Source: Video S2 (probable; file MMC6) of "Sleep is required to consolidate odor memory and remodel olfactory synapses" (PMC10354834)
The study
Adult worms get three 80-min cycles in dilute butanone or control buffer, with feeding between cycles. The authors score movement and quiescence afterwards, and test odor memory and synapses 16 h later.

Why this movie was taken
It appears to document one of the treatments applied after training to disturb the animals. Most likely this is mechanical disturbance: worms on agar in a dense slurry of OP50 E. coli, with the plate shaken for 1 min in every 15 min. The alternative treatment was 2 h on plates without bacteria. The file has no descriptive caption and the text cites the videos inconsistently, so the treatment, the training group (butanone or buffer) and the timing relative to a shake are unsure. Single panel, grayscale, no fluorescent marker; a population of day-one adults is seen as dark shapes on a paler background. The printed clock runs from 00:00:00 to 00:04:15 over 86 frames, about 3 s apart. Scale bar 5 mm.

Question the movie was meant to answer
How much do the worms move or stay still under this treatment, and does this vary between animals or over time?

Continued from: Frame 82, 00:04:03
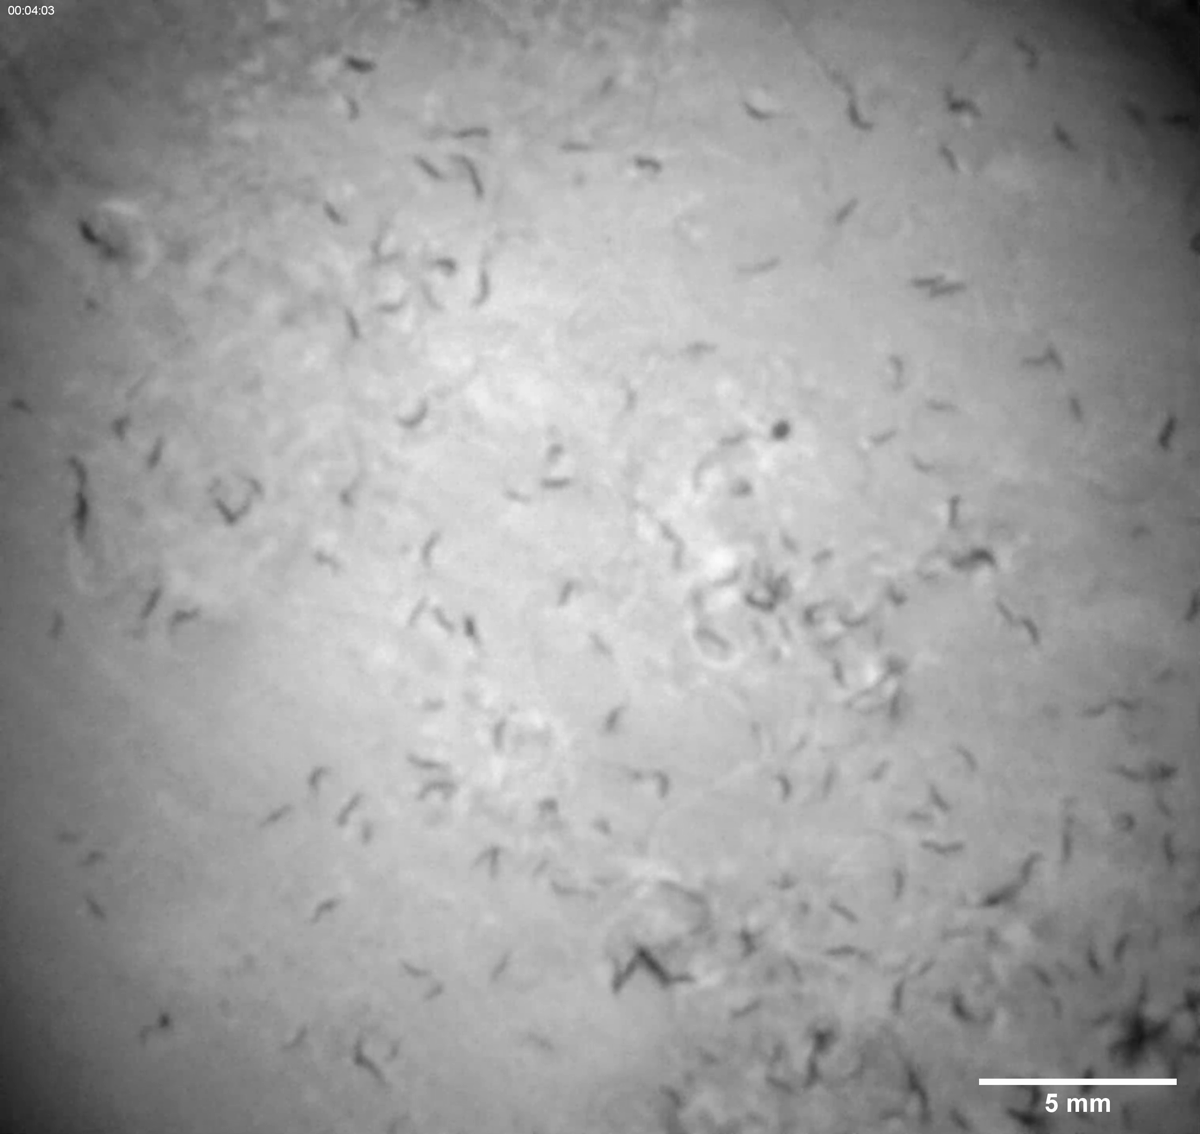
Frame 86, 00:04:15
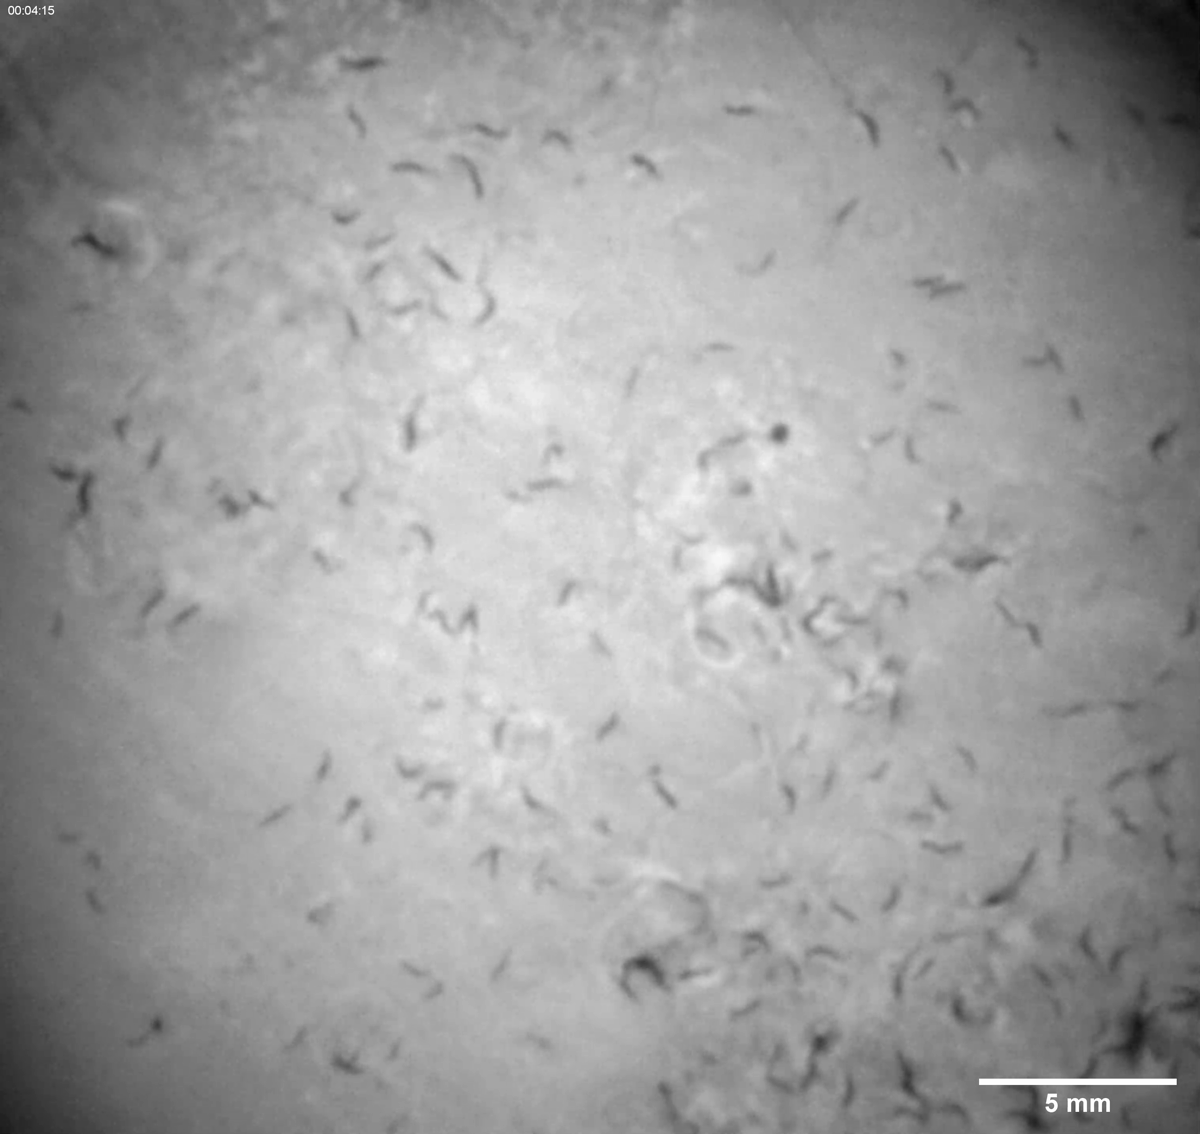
The active adults are still cycling muscle contraction faster than they travel. The one above the central knot opens from its dot within 3 s, hooks, and is a dot again by 4:15, almost exactly where it began. The hooked intermediate favours deep bending over simply tipping end-on. Below the central knot, one adult goes from a hook through a tight bend to nearly straight. A neighbour hooks and straightens twice, its bent end reaching toward a still worm that does not shift; contact is not resolved, so this is only a weak hint of low responsiveness. Three neighbours to the left link into a zigzag, another contact formed by bending. The trail-leaving worm advances about 0.4–0.5 mm in 12 s (0.03–0.04 mm/s), still slow, and its furrow persists.

Most still worms above the crowded lower edge have held posture for the whole 4 min 15 s. The upper-right pair has kept its place, but one member bent and straightened earlier before going quiet. Over the whole movie, then, activity varies strongly between animals, with no collective change over time. The treatment leaves many worms active but not all; whether the still ones sleep, feed or are injured, and whether memory suffers, this movie cannot show.

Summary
These adult worms move by alternating contraction of dorsal and ventral body-wall muscles under motor-circuit control. From 00:00:27 they separate into active and still animals, with no visible plate shaking. The active ones bend strongly but travel slowly: most below 0.04 mm/s, the quickest about 0.07 mm/s (00:02:06 to 00:02:30). One adult near the upper edge covers about 3 mm from 00:02:30 to 00:04:15 (about 0.03 mm/s), leaving a lasting furrow. Others coil, straighten and hook within about half a body length, such as the adult above the central knot that forms a dot at 00:04:03 and 00:04:15.

Many loops and rings are shared by touching worms: the pair above the central ring (00:02:15, 00:02:21) and the near-ring at the lower pale patch (00:03:06 to 00:03:21) are about 2 mm round, twice a body length. Most contacts open again, but a dense star in the most crowded corner lasts and roughly doubles its dark area from 00:02:06 to 00:03:45. Some worms, including several in sparse areas, hold almost the same place and posture from 00:00:00 to 00:04:15. In the upper-right pair, one member bends and straightens without leaving. Slow travel and the furrow fit thick bacteria or soft agar; recent quiescence could contribute.

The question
The movie answers this partly. Roughly half of the bodies that can be outlined singly (about 40–60%, depending on how faint a body is counted) keep place and outline over any 24 s, and about a fifth to a third over the whole movie. This share shows no clear trend, and no synchronised change is evident. Individual activity does change: a worm can be extended for about 20 s before bending again, as by 00:01:18, and one in the still group straightens between 00:02:42 and 00:02:51, then stops.

These shares are approximate, because bodies overlap, focus is soft and faint marks can pass for still worms. With no shake, arousal test or comparison group, the movie cannot show whether stillness is sleep, or what the treatment, butanone training or feeding contributed.

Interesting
1. Some isolated adults stay nearly unchanged for 4 min 15 s, beyond many ordinary pauses. They may be in prolonged quiescence, but stationary feeding, injury or death remain possible. The stillness is fairly certain; its cause is not. A calibrated tap or blue light, with pharyngeal pumping, would test it. RIS calcium imaging could help, but dish taps themselves can activate RIS (larvae, PMC6021397), so RIS activity alone would not prove sleep.

2. Strong bending often gives little travel. Resistance from the substrate, or the frequent reversals of dwelling on food, which was not seen off food elsewhere (PMC2762077), could break the link between muscle work and progress. I am moderately sure of the mismatch, less of its cause. Faster imaging on slurries of graded thickness, against bare agar, would separate bend frequency, reversals and slip.

3. Worms repeatedly gather or curve around pale patches, notably the lower patch and one at upper left (00:01:18 to 00:04:15). Edges may guide bodies by touch, or fluid may trap them. The association is suggestive only. Artificial pillars or droplets, compared in wild-type and touch-defective worms, would test guidance against trapping.

